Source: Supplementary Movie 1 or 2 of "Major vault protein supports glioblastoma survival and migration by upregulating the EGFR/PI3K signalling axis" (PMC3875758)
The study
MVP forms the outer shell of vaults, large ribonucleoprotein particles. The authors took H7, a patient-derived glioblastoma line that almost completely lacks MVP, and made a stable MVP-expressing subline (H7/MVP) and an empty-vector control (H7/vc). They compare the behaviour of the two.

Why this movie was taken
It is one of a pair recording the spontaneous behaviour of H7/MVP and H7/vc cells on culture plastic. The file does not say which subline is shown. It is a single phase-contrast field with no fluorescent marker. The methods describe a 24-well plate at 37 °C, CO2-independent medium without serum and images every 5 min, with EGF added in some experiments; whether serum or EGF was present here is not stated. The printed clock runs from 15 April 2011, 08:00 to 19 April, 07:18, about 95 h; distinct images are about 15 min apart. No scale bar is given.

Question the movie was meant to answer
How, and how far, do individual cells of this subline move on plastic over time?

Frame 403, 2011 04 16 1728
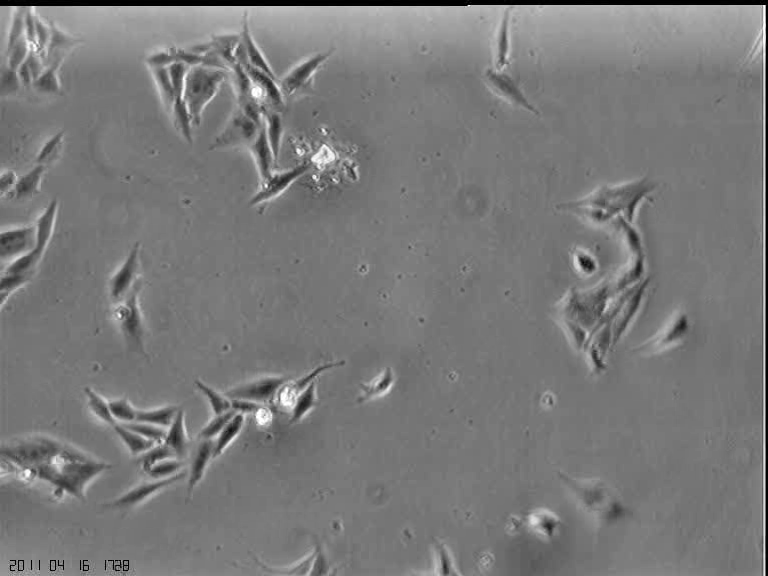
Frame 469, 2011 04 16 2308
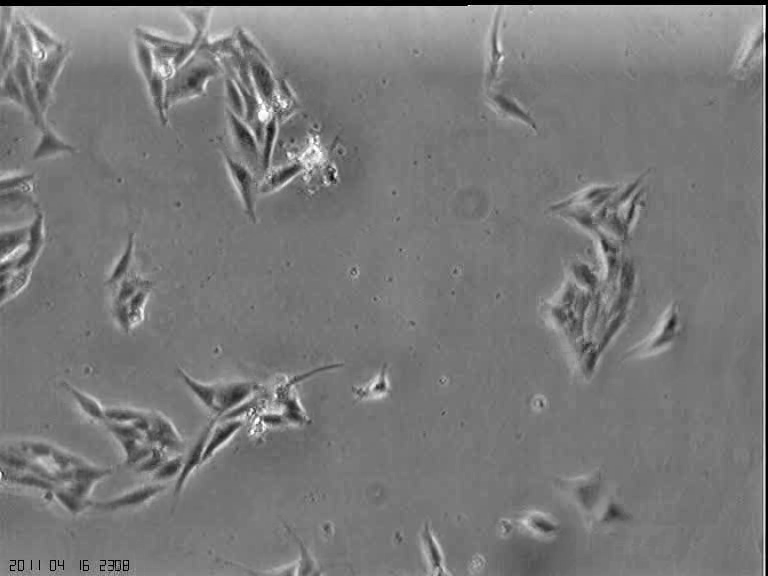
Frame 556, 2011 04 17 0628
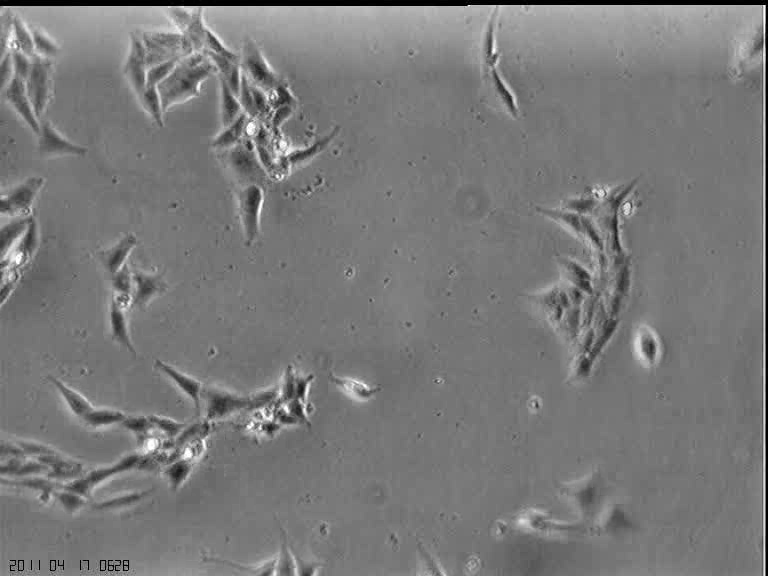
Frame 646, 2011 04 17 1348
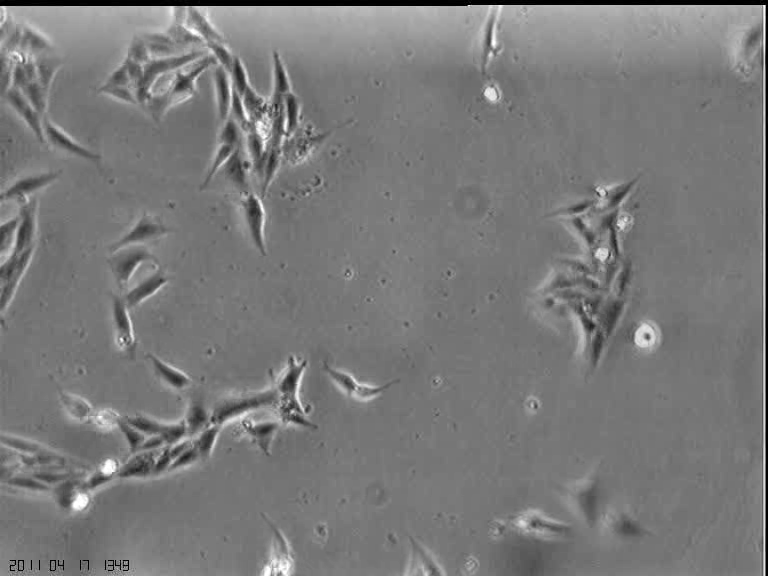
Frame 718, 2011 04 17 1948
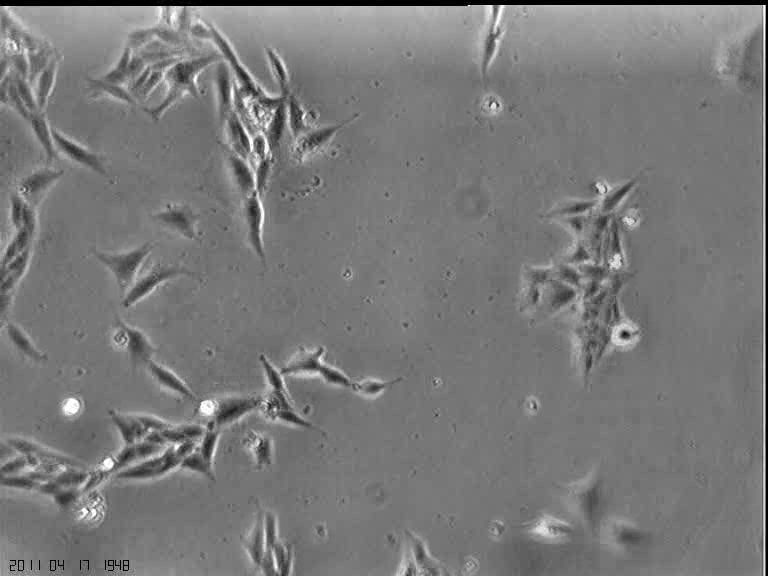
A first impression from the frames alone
A probable family divides in two near-synchronous pairs after cycles of about 33 to 40 h. Seen: the isolated pair rounds in succession on 16 April (upper cell 19:29, lower cell 21:18) and becomes about four cells. On 18 April two members round near 07:00 and give pointed bodies, and the other two are spherical together by about 12:08 and give pointed bodies by about 13:08. Known: related cells often have correlated cycle lengths. Inference: timing set at or before birth survives about 36 h of independent movement and changing contacts. The pairing may not match sisterhood: if the synchronous partners are cousins, a contact or local signal becomes more interesting than inheritance.

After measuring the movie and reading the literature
One family: cousins divided together, sisters did not
In one small family of brain-tumour cells, four granddaughters of a founder cell divided in two tight pairs made of cousins rather than sisters, but a second probable family showed sisters dividing together, so chance remains the likeliest reason.

The test that would decide this, comparing many sister, cousin and random pairs in both sublines, was not run. What follows rests on one family, with a second as a partial check.

The first reader saw an isolated glioblastoma family divide twice, the second time in two near-synchronous pairs. The pixels bear this out. A lone founder appears to divide near frame 41 and yields an upper and a lower cell, which divide at about 432 and 455. Their four daughters divide at about 859, 866, 915 and 920, after 34 to 41 h.

Tracing answers the open question of sisterhood, with one reservation. The top cell comes from the upper mother and the bottom cell from the lower; they divide 35 min apart. The other two overlap at 487-521 and cannot be told apart, but they have different mothers, so that pair, 25 min apart, is also a cousin pair. Two of four cousin pairs are thus tight; both sister pairs are 4 to 5 h apart. The reservation is that the critical overlap is compressed video.

Is it more than chance? Shared inheritance from the mother would make sisters alike, and here it did not. Nor do the tight pairs share a cycle length: the mothers divided 1.9 h apart, so lengths within a pair differ by 1.4 to 2.4 h. A contact signal fits the later pair, which lay side by side, but not the earlier, whose upper member had moved to another cluster. An unrelated neighbour divided 15 min after one family member, and 9 of 14 other divisions have another within 35 min. Simulation under assumed spreads gives two tight pairs in 3-10% of families and this cousin pattern in about 1%. Against chance, only 1.1% of quartets of unrelated divisions show two such pairs, and two of the four family members have no unrelated division within 35 min. For a family picked because it looked striking, this is suggestive and no more.

In the second lineage, two probable sisters joined by a thin thread rounded within one sampled interval and split about 10 min apart after 42 h. Sister synchrony also occurs here; whether the thread matters is untested.

The paper uses its videos for migration and division counts; I found no lineage timing. Kin correlation of cycle length is established, in sisters and in cousins. I confirm the observation, find the inherited-timing reading only partly supported, and rate it a small new case of a known kind.

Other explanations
1. Timing set at or before birth, the first reader's reading (about 15%). For: both sister gaps are alike (4-5 h), as repeated unequal inheritance would give. Against: one family; equal inheritance predicts synchronous sisters, seen in 0 of 2 granddaughter sister pairs here; cycle lengths in tight pairs are not equal.
2. Local contact or signal (about 7%). For: B and C lie side by side for much of frames 605-905; E and D are neighbours. Against: A and D divide together although A had moved to the upper cluster. No perturbation to test it.
3. Field-wide trigger (about 3%). Against: other divisions are spread through the window; the only large disturbance found, the stage jump at 343-351, is about 43 h before the first of the four divisions.
Separate risk, tracking error (about 10%): compressed video at 455-521. Exchanging L's two daughters leaves the pairing as cousins; exchanging cells across mothers there would not.
Rejected: rounding as death or blebbing, since two dark daughters follow all four.

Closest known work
Nearest: PMC7018508 (opened, passages): human neuroblastoma TET21N and mouse ES lineages, cycle lengths similar in sisters and correlated in first and second cousins though ancestral correlations fade; explained by inherited size and cycle speed. Same: cousins resemble each other in timing. Different: large numbers and cycle LENGTH rather than clock time; sisters also alike. Left as new: one glioblastoma family in which two cousin pairs are tight while both sister pairs are 4-5 h apart.
PMC12271079 (opened, passages): model, with a summary that sisters correlate highly and that cousin correlation exceeds mother-daughter in some cell types only. Same: cousin correlation. Different: no tighter-than-sisters case in the passages read.
PMC13624361 and PMC13473582 (not opened, abstracts only): synchronisation in MDA-MB-468 lineages and in stromal colonies.

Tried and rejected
Telling B from C by magnified, brightened crops: unresolved. Automated bright-cell detection as a division counter: mostly debris and edges, so divisions were read by eye. Second family: a cell divides at about 531; two probable sisters, joined by a thin thread, round together between 1013 and 1015 and split at about 1035 and 1037 (about 42 h); one touches another cell at 733-781, so identity is probable only. This counts against a rule that sisters desynchronise. Not run: lineage census in s003 and the rest of this field.

